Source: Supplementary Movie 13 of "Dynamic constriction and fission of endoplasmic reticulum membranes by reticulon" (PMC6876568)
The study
The authors ask how Drosophila reticulon (Rtnl1) acts on endoplasmic reticulum membranes, using flies, COS-7 cells and purified protein in artificial membranes.

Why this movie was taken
It belongs to the cell-free part. Purified Rtnl1 is reconstituted into a lipid membrane reservoir on a microbead. A thin membrane nanotube, a model of an ER tubule, is pulled from it with a streptavidin bead held on a micropipette and can be elongated at constant speed. Red is a fluorescent lipid (Rh-DOPE), so it shows membrane, not protein; for a tube, fluorescence per unit length scales with radius. Single panel, fluorescence microscopy, 10 frames per second, printed clock 0.0 to 1.4 s, scale bar 5 µm. The protein/lipid ratio and pulling speed for this movie are not stated, and no labels in the frames identify the bead, pipette or reservoir.

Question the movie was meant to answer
How do the shape, brightness and position of the Rtnl1-containing membrane change over time in this pulling experiment?

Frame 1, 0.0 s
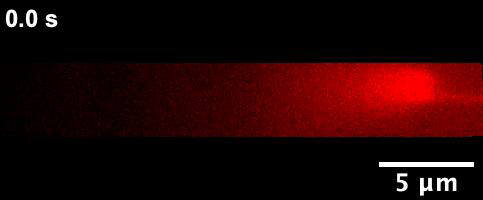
This is a minimal, cell-free version of an ER tubule: lipid bilayer, purified Rtnl1 and a pulling force, with no cytoskeleton or other ER proteins. Reticulons are known to insert hairpins into the cytoplasmic side of the ER membrane, which is thought to wedge the leaflet and favour high curvature. A nanotube drawn from the bead-supported reservoir normally settles at a radius where membrane tension, which narrows it, balances bending stiffness, which resists narrowing. During elongation, lipid and protein must flow in from the reservoir. If supply lags, tension rises and the tube thins. The experiment asks whether a membrane carrying Rtnl1 keeps its radius, narrows or breaks under that load.

At 0.0 s the membrane is already drawn out. Rh-DOPE is concentrated in a compact body about 3 µm long, and a much fainter, thin strand continues from its sharp edge out of view. The strand is probably the nanotube, since a narrow tube holds little lipid per unit length, and the body is probably membrane on one of the beads, though which one is unclear. The glow fading away on the body's other side is likely out-of-focus light, so no tube can be claimed there. Rtnl1 itself is unseen, and one frame cannot show whether elongation has begun.

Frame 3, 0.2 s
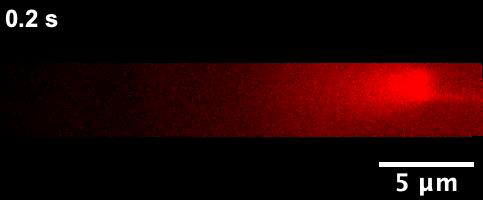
The membrane stays connected and shows no lasting change in these 0.2 s. The Rh-DOPE-rich body keeps its place, with no shift of its sharp edge beyond frame-to-frame variation, and it keeps its size and signal. The thin strand weakens by a third or more at 0.1 s but stays faintly traceable from the body's edge, and it is back to its earlier level along nearly the same line at 0.2 s.

Persistence of the line argues against scission, because a cut tube would be expected to retract into its anchors rather than hold its course and recover. The dip more likely reflects the tube moving briefly out of focus, or noise in a signal this faint, so it is not good evidence of thinning either. A steady body does not rule out elongation, since the strand's other end is out of view and could be moving while lipid and protein flow in. So far, the Rtnl1 membrane shows no sustained narrowing or break.

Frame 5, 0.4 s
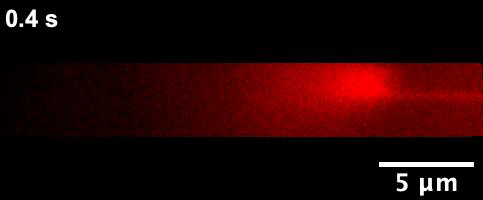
The Rtnl1 membrane is probably now being elongated. The lipid-rich body moves about 2 µm away from the strand, and a longer stretch of strand becomes visible behind it, still joined to it along nearly the same line. Most of the shift comes between 0.3 and 0.4 s. At 0.3 s the body looks smeared in the direction of travel, as expected if it had begun moving during the exposure.

This makes the body more likely to be membrane on the bead being pulled, although a moving stage could shift the reservoir instead. With the far anchor out of view, movement of the whole assembly without stretching is also possible. If the tube is lengthening, lipid and protein must enter it from the reservoir or the existing tube must narrow. The strand remains faint but continuous, with no clear constriction or gap. Glow from the moving body changes the background, so its brightness cannot yet reveal a modest change in radius.

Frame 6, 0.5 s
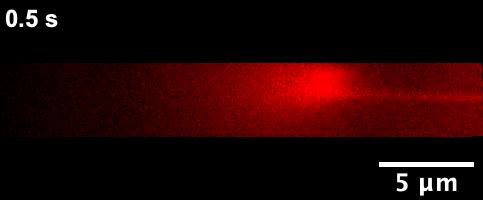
The Rtnl1 membrane is still being drawn out at a steady pace: the lipid-rich body moves about another 2 µm away from the strand in 0.1 s, roughly 20 µm/s and similar to the previous step. This sustained motion fits constant-speed pulling and makes a brief jolt unlikely, though the far anchor is still out of view, so travel of the whole assembly is not excluded.

The strand now extends over about 7 µm of the view and appears to remain attached. Its Rh-DOPE signal is clearer far from the body and fainter in the stretch just behind it. That could mean the tube is narrowing there, as expected if lipid and Rtnl1 cannot flow in fast enough to keep up with elongation. However, a slight tilt out of focus or glow from the body would look the same, so thinning is only a possibility. No definite gap or retraction is visible, so there is no evidence of scission yet.

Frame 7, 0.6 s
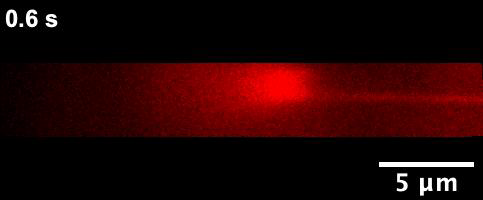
The Rtnl1 membrane is still lengthening without a visible break, and the stretch just behind the body may be starting to thin. The lipid-rich body advances about 2 µm more, keeping the pace near 20 µm/s, and roughly 9 µm of strand now trails behind it. A tube this long needs continuing delivery of lipid and protein from the reservoir, or else it must narrow to cover the added length.

The Rh-DOPE signal in the first 2 µm or so behind the body slips from roughly three-quarters to two-thirds of the level farther along, while the place where the strand looked faint at 0.5 s now shows a clearer line. The dim zone therefore travels with the body. A narrower segment carried along with the pulled end would do this, but so would a focus difference near the body, and the fall in one frame is small. Farther away, Rh-DOPE shows no obvious loss, so supply to most of the tube may be keeping up. Attachment at the body is faint, yet no retraction suggests scission.

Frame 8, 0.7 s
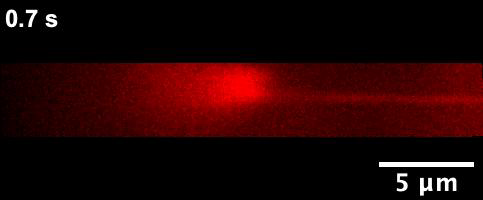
The Rtnl1 membrane keeps elongating under load and is probably thinning close to the pulled body, though it shows no break. The lipid-rich body moves about 2.4 µm farther in 0.1 s, close to its earlier pace, and about 11 to 12 µm of strand now trails behind it. The faint glow at the far end of the strand stays at the edge of the view. If it comes from the other anchor, that anchor is not travelling with the body, which weakly favours real stretching over movement of the whole assembly.

The dim stretch again follows just behind the body, now nearly 3 µm long, and its Rh-DOPE signal has fallen to about half that of the tube beyond, which keeps its level. Less lipid per unit length fits a narrower neck, with supply lagging only there; a focus difference that travels with the body remains possible. A faint trace spans the dim stretch, making a gap unlikely. The body's bright core looks smaller only because it has left the glow around the far anchor; its own signal does not fall, so nothing suggests that its lipid is draining into the tube.

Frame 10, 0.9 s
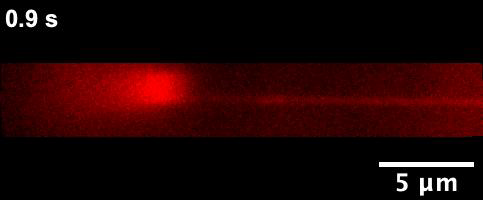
The Rtnl1 membrane is still being drawn out at about 20 µm/s, and its narrow neck is probably lengthening. The lipid-rich body travels about 4 µm in these 0.2 s, and nearly 16 µm of strand trails behind it.

The dim stretch behind the body grows from roughly 3 to nearly 4 µm, mostly in the last 0.1 s, and ends at a short, brighter segment. Its Rh-DOPE signal recovers a little at 0.8 s, then returns to about half that of the tube beyond, so it has lengthened more than it has deepened. A similar bright segment seems to follow the body over these frames while falling slightly behind. If it is the same piece of membrane, the tube between it and the body is being stretched and holds less lipid per unit length, as expected of a thinner neck under rising tension, though defocus or noise could contribute. A very faint Rh-DOPE trace crosses the dim stretch, and nothing retracts, so scission is not shown. The body dims at 0.8 s together with the stationary glow at the far anchor, so that dip is an imaging change and says nothing about lipid loss.

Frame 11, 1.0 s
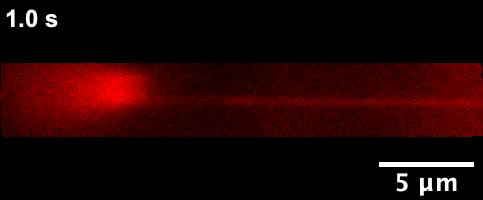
The Rtnl1 membrane keeps lengthening without a visible break, and lipid probably enters the tube mainly from its far, unseen end. The lipid-rich body advances about 2 µm again, leaving nearly 18 µm of strand behind it. The short bright segment travels almost as far, roughly 1.8 µm. If it is one piece of membrane, the nearby tube is being carried along with the body. Were the body itself feeding the tube, that segment should lag much more, so this favours the body as the pulled end and the reservoir as the far anchor, although an optical pattern travelling with the body could mimic it.

The dim neck remains close to 4 µm long and at about half the Rh-DOPE signal of the tube beyond, its change within measurement error, so stronger thinning is not supported in this step. A faint Rh-DOPE trace still crosses it, and nothing retracts. The body keeps its signal, which agrees with its supplying little lipid to the tube.

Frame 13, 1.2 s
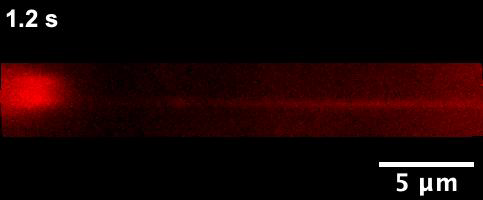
The Rtnl1 membrane is now probably thinning strongly at its pulled end, because elongation is outrunning lipid and protein supply. The lipid-rich body keeps its pace, about 2.3 µm per 0.1 s, and roughly 22 µm of strand trails it. The bright segment slows to about 1.8 and then 1.5 µm per step, so the neck between them lengthens from about 4 to nearly 6 µm. Its Rh-DOPE trace, steady at about half the level of the tube beyond until 1.1 s, drops to under a third at 1.2 s.

The narrowing also seems to spread. At 1.2 s the segment shortens and dims, and beyond it the tube, which was even at 1.1 s, is dim near the segment and brightens gradually over about 10 µm toward the far anchor. Such a gradient is expected if membrane enters from the far end and flow along the tube cannot keep up, although this single frame could include some defocus. Membrane-embedded Rtnl1 may add the drag that slows this flow; protein coats of a different kind, endophilin scaffolds, do so on pulled tubes [PMC5576516]. The segment still moves toward the body and a faint trace crosses the neck, so it is probably intact; a cut would be expected to release it toward the far anchor.

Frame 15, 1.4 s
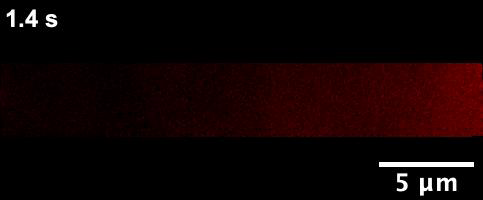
The Rtnl1 membrane probably breaks between 1.2 and 1.3 s, after at least 22 µm of tube has been drawn out. At 1.3 s the Rh-DOPE line is gone along nearly all its visible length, leaving only a blurred, slightly slanting stub of about 2 µm at the far-anchor end. By 1.4 s the stub is gone too, while the stationary glow at that end stays about the same. This fits a cut tube losing its tension and being drawn back into the reservoir, at well over 100 µm/s if it broke in the neck, though a slack tube drifting out of focus could account for part of the loss. The body, still advancing about 2 µm per step, leaves the view without a visible tube attached.

Unlike the dip at 0.1 s, the signal does not return, so defocus alone is less likely. The earlier thinning and the remnant's position favour failure near the pulled end, through scission of the neck or detachment from the body. Rtnl1 drag may have limited membrane supply until the thinning neck failed, but the break itself is unseen, and nothing in this movie reports protein, tension or a lipid-only tube.

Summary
Purified Rtnl1 and lipid form a membrane nanotube that models an ER tubule. Tension narrows the tube, bending stiffness resists, and elongation requires lipid and protein to flow in from the reservoir. At 0.0 s a thin strand already joins a lipid-rich body, probably membrane on the pulled bead; in companion Movie 12 a similar bright body also draws a tube away from a stationary glow. The body stays put until about 0.3 s, then travels at about 22 µm/s. The strand lengthens behind it to about 18 µm at 1.0 s and at least 22 µm at 1.2 s. Most of the tube keeps its Rh-DOPE signal until 1.1 s, so supply there probably keeps up. The stretch behind the body does not: its signal falls from nearly that of the rest at 0.4 s to about half by 0.7 s, and under a third at 1.2 s, while this dim neck grows from about 3 to nearly 6 µm. At 1.2 s the dimming also spreads along the tube. At 1.3 s only a short stub remains at the far end, and by 1.4 s it too is gone. The tube probably broke between 1.2 and 1.3 s and retracted toward the reservoir, which agrees with the authors' caption, "fission of a nanotube".

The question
The movie answers this partly. Position is clear: the body moves steadily (0.4, 0.7 and 1.0 s) and has left the view by 1.4 s, while the tube lengthens and then disappears. Shape is fairly clear: the membrane forms one long, thin tube without visible branching, and its loss from 1.3 s, with a remnant only at the far end, fits scission or detachment near the pulled end. Brightness is less certain: the neck dims progressively before the loss while the body keeps its signal, which suggests narrowing, but focus and background glow prevent a reliable radius. The break itself falls between frames. Without visible protein or a lipid-only control, this movie cannot show that Rtnl1 causes the failure.

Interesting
First, thinning starts in the neck near the pulled end and by 1.2 s forms a gradient over some 10 µm of tube. Drag from membrane-embedded Rtnl1 could slow lipid flow and make tension highest there. Endophilin scaffolds cut pulled tubes through such friction, while bare tubes survived pulling at up to 20 µm/s [PMC5576516]. In Movie 12, however, the remnant stays on the moving body, so that tube failed nearer the other end; the weak point is not fixed. I am moderately sure of the dimming, less of the cause. Pulling at several speeds and protein densities, with a lipid-only control and force readings, would test it.

Second, a short, brighter segment follows the body and gradually lags. In Movie 12 too, a bright part of the tube travels behind the body and becomes the free end of the remnant, which makes a real feature of the membrane more likely than an optical pattern. It could be a wider or slower-flowing patch, perhaps with a different Rtnl1 density. My confidence is low to moderate. Labelled Rtnl1 imaged together with the lipid, plus photobleached marks to track flow, would distinguish these.

Third, nearly the whole visible tube clears within about 0.1 s, whereas the remnant in Movie 12 shortens at only about 20 µm/s. Different tension, membrane supply or Rtnl1 density could explain this, or part of the tube here may have gone slack and out of focus. I am fairly sure of the disappearance, less of its mechanism. Imaging at 1,000 frames per second with both anchors in view would locate the break and measure recoil.

